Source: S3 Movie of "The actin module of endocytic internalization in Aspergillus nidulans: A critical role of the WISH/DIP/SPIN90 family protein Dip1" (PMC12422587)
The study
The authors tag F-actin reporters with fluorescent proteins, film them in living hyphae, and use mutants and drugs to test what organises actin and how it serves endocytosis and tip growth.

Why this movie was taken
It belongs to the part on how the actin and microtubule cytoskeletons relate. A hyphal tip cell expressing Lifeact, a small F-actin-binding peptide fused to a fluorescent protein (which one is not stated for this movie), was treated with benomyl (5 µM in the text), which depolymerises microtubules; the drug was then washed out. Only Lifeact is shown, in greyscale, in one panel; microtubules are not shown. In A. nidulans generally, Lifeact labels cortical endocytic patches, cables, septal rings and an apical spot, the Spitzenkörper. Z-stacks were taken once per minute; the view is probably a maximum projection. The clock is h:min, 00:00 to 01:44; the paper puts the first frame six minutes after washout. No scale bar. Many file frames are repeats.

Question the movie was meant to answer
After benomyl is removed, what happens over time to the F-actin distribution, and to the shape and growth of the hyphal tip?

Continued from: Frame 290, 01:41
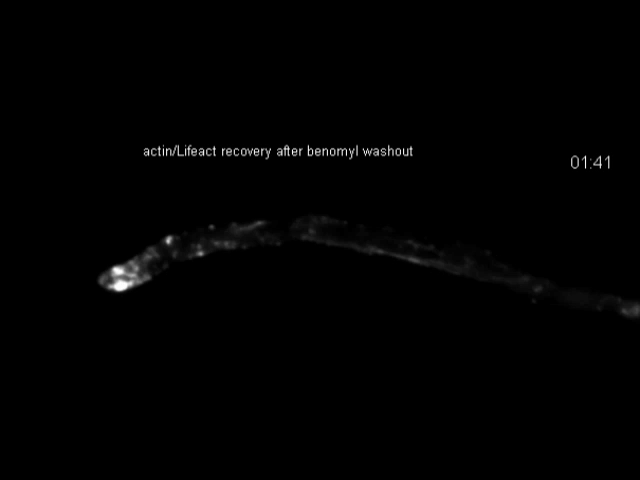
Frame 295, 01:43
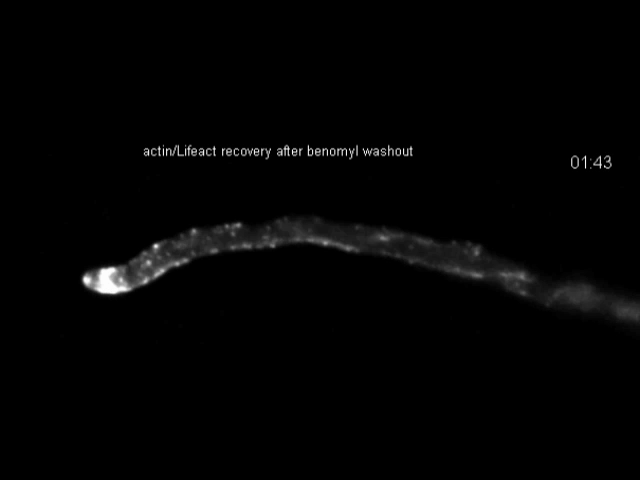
The hypha now shows its polarised layout in full, with an apical F-actin spot, a dim gap and a complete endocytic collar, while extending almost three-fifths of a tube width in two minutes. Both stacks contribute, so the recovered pace holds and vesicle delivery is probably still steady.

At 01:42 the inner flank mass spreads across the tube toward the outer one, with only a weak brightening at the apex. By 01:43 the collar is a dense cross-band trailing back along the inner flank, and a bright spot sits at the foremost point, again probably the Spitzenkörper. Faint streaks in the gap may be cables, but glare in this brighter stack could blur them.

The new growth turns clearly toward the outer side, giving the tip region a slight S-shape and strengthening the view that the exocytic focus has shifted.

Separate patches line both flanks behind the collar. The long strand in the older part breaks up or shifts, consistent with cable remodelling.

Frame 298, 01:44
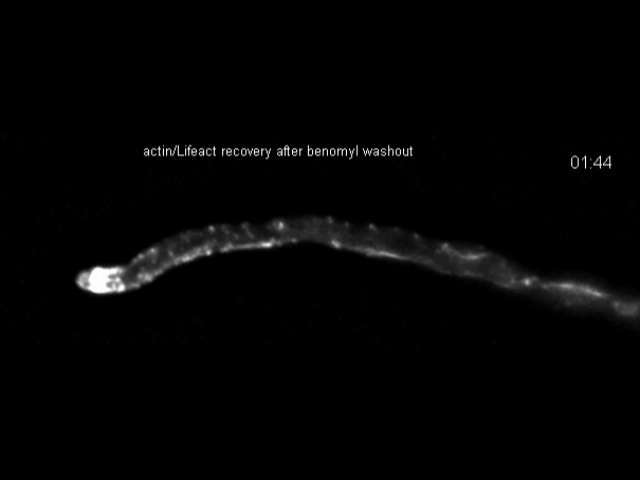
The hypha ends the movie still extending, by about a quarter of a tube width in this last minute, which matches its recovered pace. Its endocytic collar stays subapical but thickens into a dense block filling the tube, with short finger-like projections at its rear. These may be cables leaving the collar or patches in rows, and saturation hides the detail inside. The dome ahead is only diffusely labelled, with no distinct spot, so Spitzenkörper actin again appears to fluctuate without stopping growth.

Behind the tip, long strands lie along the inner flank, and others curve through the older part and farther back. They are probably cables or actin 'worms', newly arranged or brought into focus, and no septal ring is resolved.

Across the movie, the blunt, nearly stalled tip with crowded apical patches first swelled as it restarted, then became a slimmer, steadily growing one with a mostly subapical collar. Microtubule recovery is the likely cause, but it was not imaged.

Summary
A hypha grows by secreting membrane and wall enzymes at its apex while actin patches just behind recycle membrane by endocytosis. In other work, microtubules supply this site over long distances and actin cables serve the last stretch.

At 00:00 this cell crowds Lifeact-labelled patches into a blunt apex, and it barely advances until about 00:22. It then restarts, still haltingly, and the end swells by about a fifth by 00:32, so expansion is at first poorly focused. By 00:41 a slimmer tip projects from this bulge, which then stays put, as expected if only the apex expands. Collar-like patterns come and go from 00:28.

Extension becomes nearly continuous after 00:53. The collar is mostly subapical from 00:56, with lapses such as 01:11. An apical spot, probably the Spitzenkörper, recurs most clearly from 01:12. The tip advances about three tube widths from 00:00 to 00:52, but about five from 00:52 to 01:17 and six from 01:17 to 01:44. Long strands, cables or actin 'worms', run along the older part at 01:17 and 01:44. The near-black 01:34 stack is an imaging failure, and the 01:24 stack is a misplaced copy of 01:26.

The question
The movie answers the descriptive question clearly for this one cell. F-actin goes from patches crowded at the apex (00:00) to a mostly subapical collar behind a dim dome (00:57, 01:10, 01:43), often with an apical spot (01:12 to 01:16). The blunt, stalled tip swells, then narrows and grows steadily (00:41 onward, compare 00:00 with 01:44). The collar still shifts from minute to minute (00:52, 01:11), but in the study's untreated hypha filmed with labelled nuclei it also crowds toward the apex in some stacks, so such lapses need not mean incomplete recovery.

It answers only partly whether microtubules cause this. They are unseen, and there is no pre-drug record or cell kept in benomyl. Elsewhere, benomyl slows extension to about a third and leaves the Spitzenkörper less stably placed (PMC3281053). The late pace here, about 0.23 tube widths per minute, is roughly two-thirds of that untreated hypha's, though conditions may differ, so full recovery of rate is not shown.

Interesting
1. Growth restarts by 00:27, about half an hour before the collar becomes frequent. Focused exocytosis may therefore position the collar, rather than needing it in place first. In *Neurospora*, an apical cap of patches likewise becomes a collar as elongation speeds up and a Spitzenkörper appears (PMC12387980). Confidence is moderate, since saturation hides patches. Image a vesicle marker such as RabE (Rab11) together with an endocytic patch marker in many cells, and measure which focuses first.

2. The apical spot disappears repeatedly while growth continues (01:08 to 01:10, 01:44), and it lies off-centre toward the side of a turn at 01:33 and 01:39. Spitzenkörper actin may fluctuate while vesicle supply persists, and its position may steer. Confidence is low to moderate, because the spot could follow the turn or leave focus. Film Lifeact with a secretory-vesicle marker every few seconds, and test whether spot offset predicts later turning.

3. Long strands and changing loops occupy the older part late (01:28 to 01:30, 01:36 to 01:44). They could be cables, actin 'worms' like those moving along untreated hyphae in this study, actin around organelles or material for a future septum. Confidence is moderate for filament bundles and low for the rest. Film every few seconds to see whether strands travel, label tropomyosin (which the study reports is absent from worms), nuclei and vacuoles, compare a formin SepA mutant, and continue until septation.

